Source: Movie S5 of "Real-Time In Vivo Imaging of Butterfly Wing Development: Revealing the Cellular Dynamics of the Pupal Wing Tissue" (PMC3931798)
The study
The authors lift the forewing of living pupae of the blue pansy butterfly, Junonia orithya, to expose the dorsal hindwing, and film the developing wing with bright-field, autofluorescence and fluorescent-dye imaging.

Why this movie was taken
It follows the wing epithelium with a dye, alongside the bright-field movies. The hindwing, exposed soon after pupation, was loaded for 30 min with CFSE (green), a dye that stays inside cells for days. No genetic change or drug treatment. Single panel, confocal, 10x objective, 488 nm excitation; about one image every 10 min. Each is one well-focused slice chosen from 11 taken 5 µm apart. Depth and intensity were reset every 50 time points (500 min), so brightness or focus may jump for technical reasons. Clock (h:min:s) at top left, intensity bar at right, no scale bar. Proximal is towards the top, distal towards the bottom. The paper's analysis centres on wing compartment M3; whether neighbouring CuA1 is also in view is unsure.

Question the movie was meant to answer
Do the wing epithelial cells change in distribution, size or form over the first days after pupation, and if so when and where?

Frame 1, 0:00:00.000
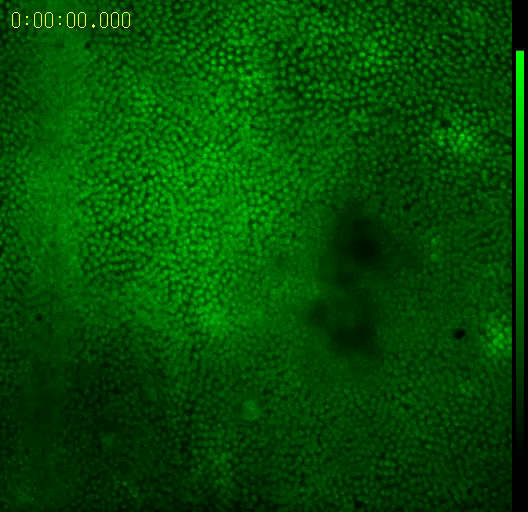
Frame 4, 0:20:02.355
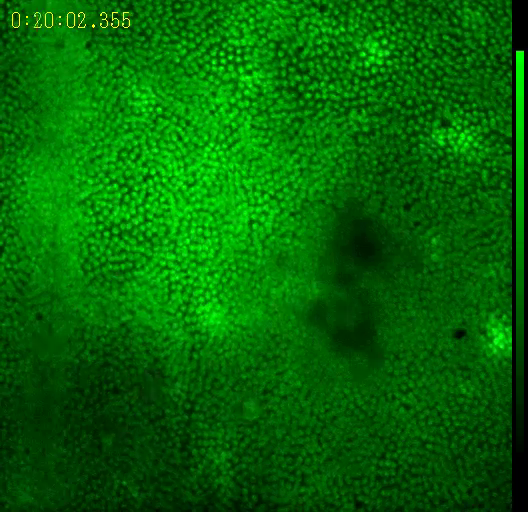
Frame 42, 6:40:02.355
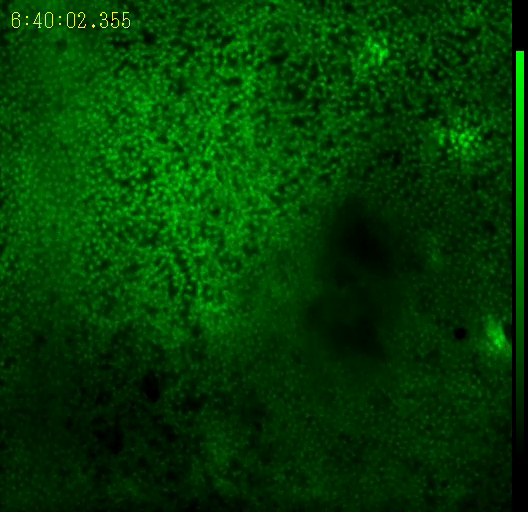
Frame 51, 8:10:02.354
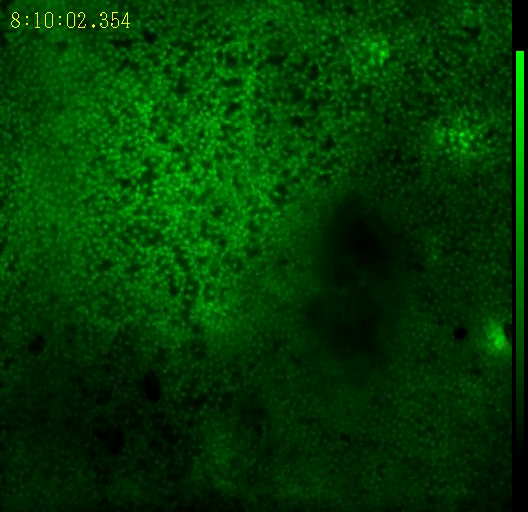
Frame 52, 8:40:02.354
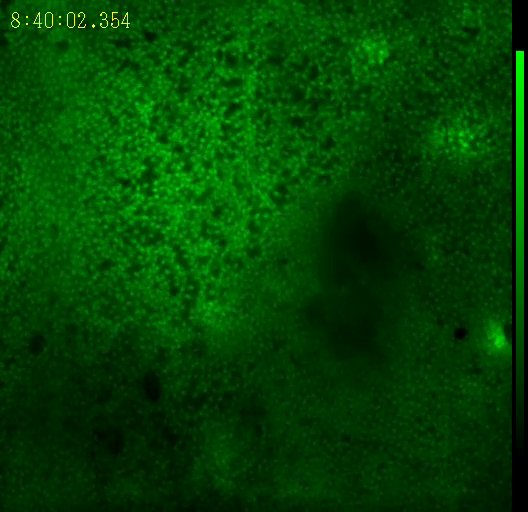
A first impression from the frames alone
The epithelium opens between its cells for hours and then closes again in place, well before scale rows. The regular mosaic breaks into clumps around dark spaces, distally from about 1:40 and proximally and centrally from 2:30, and is nearly whole again by 13:50 except distally. Gaps open and shrink where they are, so the sheet stays connected. Distal tissue opens first and closes last, while the side near the dark patch closes early, so the episode has a spatial order. Cells could be bunching under a buckled cuticle and relaxing, recovering from loading or exposure, or passing through the focal slice at a deeper, looser level. A normal, temporary loosening of the sheet soon after pupation would be a notable stage.

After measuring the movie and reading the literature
Young butterfly wing sheet opens gaps, then fills
In one filmed butterfly pupa, dark spaces appear between the wing's skin cells a few hours after pupation and mostly fill in by about 14 hours; the authors reported this themselves, and the movie cannot show whether the sheet really loosens or is merely seen at a deeper, looser level.

First, what cannot be tested: only one of 11 slices was published, from one of two stained wings and without an unloaded control, so whether the sheet truly loosens is undecided.

What is seen is solid. After pupation the wing epithelium is a mosaic of rounded cells about 8 pixels apart. From around 3 h dark spaces grow between them, peak near 6.5-8 h and mostly fill by about 14 h, long before scale rows. Dark spaces number 30 early, 156 at the peak, 36 at frame 84 and 16 at frame 103. Of the 156, 100 went from closed to open to closed by frame 84, moving a pixel or so. Not all obey: 33 were already dark at the start and 40 were still dark at frame 84, more of them distal.

This is not a display effect. Opening occurs within one depth and intensity setting and closing continues within the next. The drop at the reset between frames 51 and 52 is mostly an added grey offset, and 138 of 156 gaps persist through it.

The spatial order is weak. One measure shows no proximo-distal trend in opening; the other shows earlier distal opening but follows brightness more closely. Later distal closing is significant by one measure only, and leans on dark objects that never close. The side toward the eyespot compartment closes a little earlier.

On cause I lean slightly to a fixed plane cutting a sheet whose height changes, together with clustering below the surface. J. orithya cells are bundled with sparse areas at depth; its tissue is wavy and clustered at 6 h and smooth at 12 h; and live hindwings show dents that form and recover over hours, though only one of three at these times. Both bright cell groups examined here blur as gaps close. Against this, gaps grow smoothly in place, survive the depth reset, and edge sharpness gave no support. Real separation filled by division, the authors' idea, is nearly as likely: density dips, then exceeds the start by at most a quarter. A handling response is possible.

The source paper already reports the episode in text and Figure 5: black patches at about 6 h, perhaps gaps from mobility or division, gone by 16 h. Other opened movies do not resolve cells, and Figures 2 and 3 skip these hours. Only the gap-by-gap refilling and a tentative regional difference remain new. The finding is real but already published.

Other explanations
1. True temporary separation between cells, with division then filling the gaps (the authors' proposal): about 35%. For: in-place growth; gaps largely survive the depth reset (138 of 156); density dips then exceeds the start; cells look smaller later. Against: no z data; density gain is at most 1.25x, far from doubling; no mitoses resolved; wide holes through the whole sheet would breach its barrier (inference). 
2. Effect of exposure, loading or light on cells, then recovery: about 15%. For: the wing was exposed and loaded for 30 min, with no unloaded control. Against: onset is delayed by hours; clustering at 6 h is also described in pupae fixed whole, although those are forewings. 
3. Pure display or reset artefact: under 5%. Rise and fall occur within single settings, though most of the step at 51/52 is display offset. 
4. Uneven dye loss in some cells: fits the 19 of 156 dark places still dark at frame 103, not the 112 that opened and refilled.

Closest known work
Nearest: PMC3931798 (source, opened): same movie, same event, same timing, same gap idea. Left as new: only the count of individual gaps that open and refill at fixed positions, and a weak regional difference. 
PMC13255644 (opened): J. orithya wavy and clustered at 6 h, smooth at 12 h; dents forming and recovering over hours around the eyespot organiser in 3 hindwings, one at matching times. Differs: clusters and dents, not gaps that refill; sections mainly of forewing. 
PMC4481267 (opened): J. orithya cells loosely packed at 1 h, bundled at depth; static. 
PMC8320941 (opened): Zizeeria, clusters separated by haemolymph space below a tight surface; static. 
PMC6237780, PMC4445562 (opened): no matching cellular gaps in the passages found. 
PMC11856899, PMC5240560, PMC7110832: seen only as search results, not opened.

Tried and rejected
Spectral cell-pitch estimate: its peak jumped to gap spacing (12.2 px), so not used to count cells. Raw distal darkness: confounded by lasting dark objects and offset, so masked. Edge sharpness of 2 dark objects as a focus gauge: the two disagree, and they may not lie at cell depth. Movies S2-S4 as repeats: cells not resolved. Spatial order of opening: two measures disagree. My first reading that the reset shows a real drop in gaps: mostly grey offset.

